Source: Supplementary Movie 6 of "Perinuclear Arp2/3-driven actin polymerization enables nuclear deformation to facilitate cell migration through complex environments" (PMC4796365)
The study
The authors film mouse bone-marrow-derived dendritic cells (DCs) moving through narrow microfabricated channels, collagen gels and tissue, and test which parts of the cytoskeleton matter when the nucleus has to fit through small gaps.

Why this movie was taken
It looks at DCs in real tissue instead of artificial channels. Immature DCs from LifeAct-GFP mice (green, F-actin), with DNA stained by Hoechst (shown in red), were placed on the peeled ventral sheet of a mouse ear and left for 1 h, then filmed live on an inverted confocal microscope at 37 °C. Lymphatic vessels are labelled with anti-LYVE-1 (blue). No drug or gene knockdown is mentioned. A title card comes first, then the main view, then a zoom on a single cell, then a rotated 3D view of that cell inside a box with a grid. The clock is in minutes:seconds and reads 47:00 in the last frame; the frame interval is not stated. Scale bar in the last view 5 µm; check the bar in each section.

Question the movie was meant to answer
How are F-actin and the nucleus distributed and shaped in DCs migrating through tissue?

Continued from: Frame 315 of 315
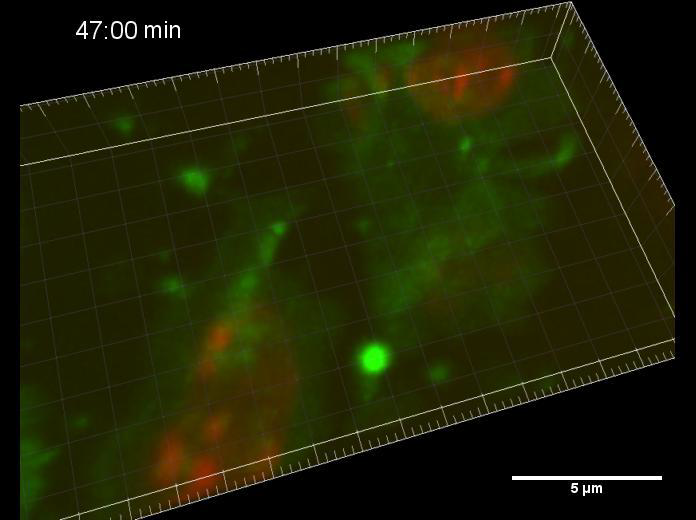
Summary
Dendritic cells crawl through skin by reshaping themselves into existing gaps, and the nucleus is the part hardest to fit. In this explant they moved intermittently with no common drift toward the lymphatic, as expected for immature cells.

The boxed cell began with a rounded nucleus, about 5 µm across, and F-actin concentrated on one flank of a narrow neck. LifeAct there rose further between 6:00 and 8:00, nearly together with DNA entry. By about 20:00 DNA was filling the process ahead, while the nuclear rear barely moved. From about 31:30 the rear body emptied faster and the front lobe widened, probably through falling resistance and elastic re-expansion. The last rear lobe cleared by 46:00. The actin stayed near the neck, then dwindled to patches in a tail, and by 47:00 the elongated nucleus was advancing as a unit.

A second cell, the boxed cell's neighbour, formed an hourglass nucleus with actin at its waist, which dispersed by about 44:30 as the nucleus became a broad oval and moved on. A third, slender cell carried a nucleus as thin as 2.5 µm with little actin along it. Actin assembly at the neck probably helps deform the nucleus in the first two.

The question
The movie answers this partly: clearly for distribution and shape, not for cause. In two cells passing narrow points, F-actin concentrates beside the nuclear constriction, and the nucleus becomes a teardrop, an hourglass or two lobes joined by a neck (frames 96, 111–205, 239–293). In the boxed cell the actin is lopsided early and appears more enclosing around 34:00–39:00, but the rotated view is nearly face-on and a closed ring is never shown. No dense actin cap forms behind its nucleus. Once DNA clears, the concentration largely disperses (frames 110, 205, 315). The slender cell's nucleus stretches to about 15 µm twice, at the start and near 28:00, with only modest LifeAct at its front in between, so a thin nucleus does not always carry strong actin. Two clear passages, an unlabelled matrix and no perturbation leave squeezing, pulling and passive crowding unresolved. In other work, compression makes dendritic cells build a central actin pool ahead of the nucleus that pushes outward and widens the path (PMC12307229); that too could fit the actin seen here.

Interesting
First, chromatin seems to pass unevenly: diffuse DNA fills the front lobe while chromocentres linger, and one emerges as a streak and later rounds up. Stiffer heterochromatin may limit passage. I am moderately sure of the lag and less sure of its cause, since dim DNA and depth can mislead. Tracking labelled chromocentres in 3D, with heterochromatin softened, would test this.

Second, the boxed and hourglass nuclei narrow with strong actin, while the slender nucleus is drawn thin without it. Perhaps local, abrupt constrictions or bends trigger actin assembly, whereas a long, even track does not. Confidence is low to moderate, from three cells and an unseen matrix. Labelled collagen, Arp2/3 and nuclear-envelope markers, and acute Arp2/3 inhibition could separate trigger, squeezing, path widening and crowding.

Third, the horseshoe nucleus keeps its shape after its central actin signal fades, and diffuse LifeAct lies in a likely indentation of the threaded nucleus at 47:00. Indentations may be held by microtubules, the centrosome or nuclear stiffness rather than dense actin. Confidence is low. Imaging those structures with lamin A/C, then depolymerising microtubules, would test it.

